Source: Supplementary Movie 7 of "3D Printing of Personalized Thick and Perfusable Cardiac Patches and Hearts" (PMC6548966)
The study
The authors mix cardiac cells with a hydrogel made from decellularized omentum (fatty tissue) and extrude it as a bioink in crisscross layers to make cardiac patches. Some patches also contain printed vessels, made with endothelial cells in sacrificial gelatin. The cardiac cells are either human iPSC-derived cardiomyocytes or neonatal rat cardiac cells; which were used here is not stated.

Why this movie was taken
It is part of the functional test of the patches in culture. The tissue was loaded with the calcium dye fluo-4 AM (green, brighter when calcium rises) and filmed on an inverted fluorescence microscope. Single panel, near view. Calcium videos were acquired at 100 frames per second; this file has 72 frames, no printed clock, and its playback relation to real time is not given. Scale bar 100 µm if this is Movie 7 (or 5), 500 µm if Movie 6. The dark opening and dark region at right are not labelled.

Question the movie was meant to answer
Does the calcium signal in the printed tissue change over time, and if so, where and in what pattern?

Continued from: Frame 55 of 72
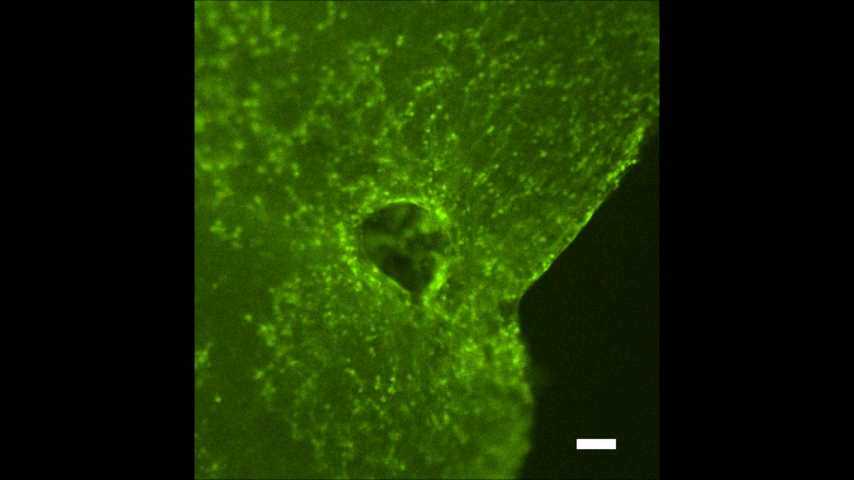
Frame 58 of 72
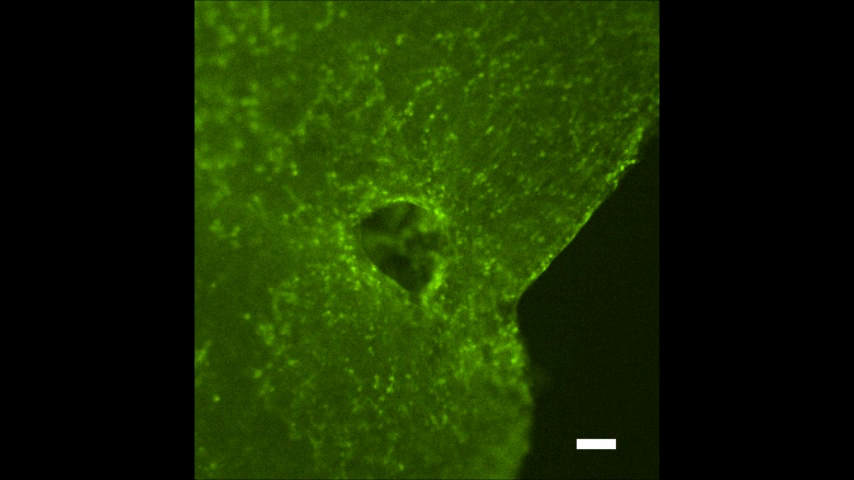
The patch is in the shared recovery phase of its third beat, with cells clearing calcium as the muscle in view relaxes. Fluo-4 signal falls steadily in the tissue behind the upper free edge, in the bridge beside the opening and, clearly now, in the chains below the opening. The lobe past the notch also dims but keeps more signal. The late-firing cluster at the far flank and the lobe's smoother end fade later than the upper tissue, consistent with late release followed by ordinary SERCA and sodium-calcium exchanger clearance.

The notch creeps a few micrometres further from the empty side, with smaller shifts at the opening and almost none among cells deep in the upper tissue. This unevenness comes from lengthening: the upper tissue regains more than half a percent in area, and the tissue below the opening starts to follow. The remaining travel is probably a pull from tissue outside the view rather than shortening here.

This stage matches frame 37, twenty-one frames earlier, as does the third upstroke with the second. The longer pause therefore has not visibly altered how quickly the transient decays.

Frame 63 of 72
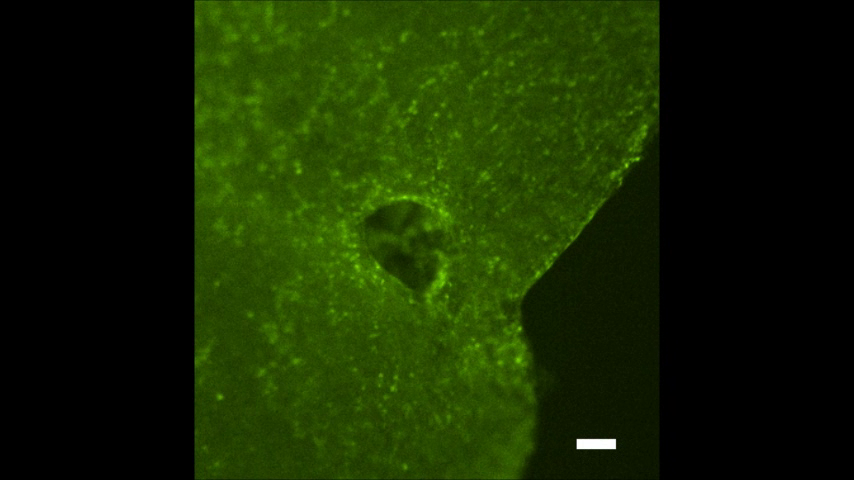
The patch is finishing calcium recovery and relaxing mechanically, with no new beat yet visible. Fluo-4 signal keeps falling behind the upper free edge, in the bridge beside the opening and in the chains below it. The late-firing cluster at the far flank now fades too, while the lobe past the notch still keeps the most signal. Continued SERCA and exchanger clearance would let the myofilaments release their grip, and cells both above and below the opening regain nearly their full spacing.

The notch, the opening and surrounding cells move back toward the empty side, slowly at first and then more clearly, by about 10 µm near the notch and slightly more deep in the upper tissue. Because no upstroke accompanies this return, elastic recoil of the gel and matrix explains it better than pull from newly activated tissue in view.

At 15 frames after the third wave reached the opening's upper rim, a fourth is still absent, so this interval already exceeds the first one, again suggesting variable pacing.

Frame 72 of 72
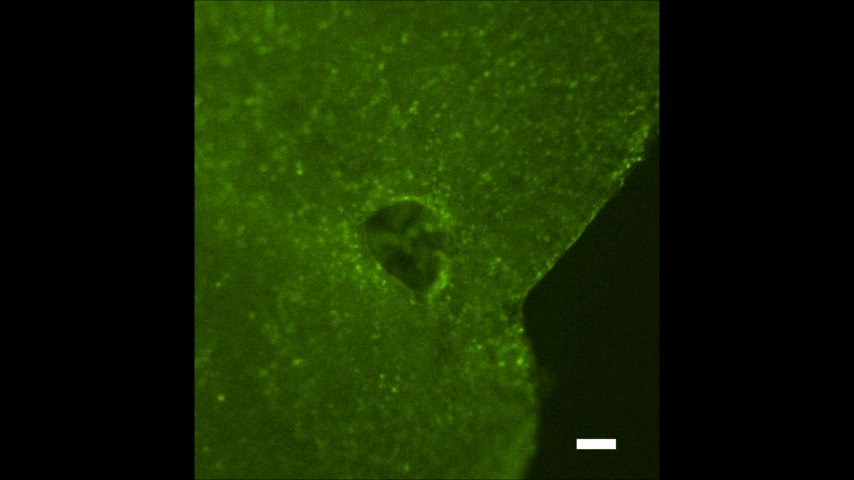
The patch settles into diastole, with calcium still being cleared and no new beat before the movie ends. Fluo-4 signal declines gradually around the opening, in the chains below it and in the lobe, and only slightly behind the upper free edge, leaving isolated bright cells over a fading haze. SERCA and the sodium-calcium exchanger probably still do most of this; the three beats reached nearly equal peaks, so bleaching over the movie is probably small.

The notch and opening move about 8 µm farther toward the empty side, pause around frames 67–70, then creep back by about 3 µm in the last steps. Cell spacing hardly changes, as expected once crossbridges have detached and the gel has recoiled. The late creep has no calcium rise in view behind it, so it may be passive settling or a pull from elsewhere.

The third wave reached the opening's upper rim 24 frames ago, so this interval already exceeds the earlier 15 and 21. Signal was still falling 15 frames into it, so the second beat probably began before recovery was complete. The three recorded waves thus share one route but not one rhythm, suggesting stable coupling with irregular, perhaps slowing, pacing.

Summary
Cardiomyocytes in this decellularized-omentum gel work as a coupled muscle. An action potential releases calcium in each cell, probably passes between cells through gap junctions, and is followed by shortening and calcium clearance, probably mainly by SERCA.

The movie opens in the decay of an earlier beat. Three new waves then enter from beyond the upper field edge. They reach the opening's upper rim at frames 12, 27 and 48, and sweep past both sides of the opening by the next frame (13, 28, 49). A cell cluster at the far flank and the far lower corner fire one to two frames later. Early-firing tissue near the upper free edge generally dims first. Shortening follows the same order: cells in the upper tissue draw together by about 2% in area, most strongly around the calcium peak, and those below the opening by about 1% one to three frames after it. As calcium falls and the muscle lengthens again, the whole patch swings 10–20 µm away from the empty side (about frames 16–22, 30–40 and 51–58), then returns. The intervals are 15 and 21 frames, with no fourth wave in the last 24. By frame 72 most cells have faded into a dim haze. Real times are unknown, and every third step carries only about half the usual change, so frames are not evenly spaced.

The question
Yes, the calcium signal changes over time: it rises and falls repeatedly across most of the tissue. The pattern is a wave from the upper tissue to the opening, then to the cells below it and the lobe past the notch, with late cells at the far flank and lower corner. Frames 12–13, 27–28 and 48–49 show the spread; 13, 49 and 72 contrast active with recovered tissue.

The movie answers clearly that the signal changes, and that the route repeats. The study's wide-view film shows this same opening, with the same beats, and follows each wave from about a millimetre upstream some six frames before it reaches the opening. The pacemaker still lies out of view, most of the front crosses this field within one of the longer steps, and rate and conduction velocity cannot be calculated. Gap-junction coupling is inferred.

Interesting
1. Conduction is uneven. The edge strip above the notch fires about two frames after cells only some 200 µm up the same edge, and the far-flank cluster and lower corner lag in all three beats; in the wide view that corner belongs to a broader late-firing expanse. Sparse coupling or a detour could delay them. I am confident of the lags, less so of the cause; the flank cells brighten before much movement, which argues against focus change. Faster voltage mapping with connexin-43 staining, or motion blocked by blebbistatin, would test this.

2. The route stays stable while the interval varies (15, 21, more than 24 frames). In the wide view the upstream tissue also stays quiet during the pauses, so a wave blocked just outside this field is unlikely; irregular or slowing pacing, or block further away, remains. Confidence is moderate, because three waves are few. Rat cardiomyocyte monolayers also show variable intervals and occasional pauses (PMC4452796). Longer, time-stamped recordings with and without electrical pacing would help.

3. Two kinds of motion are mixed. Local shortening begins after local calcium rises and releases as calcium falls, as reported in human iPSC-derived cardiomyocytes (PMC5754453). The larger sideways swing comes later, is nearly uniform and is greatest when the tissue in view has largely lengthened, so it probably reflects later-firing tissue elsewhere or the whole piece swinging. I am confident of the order, unsure of the swing's cause. Simultaneous force, strain and calcium recordings of a whole, anchored patch would help.

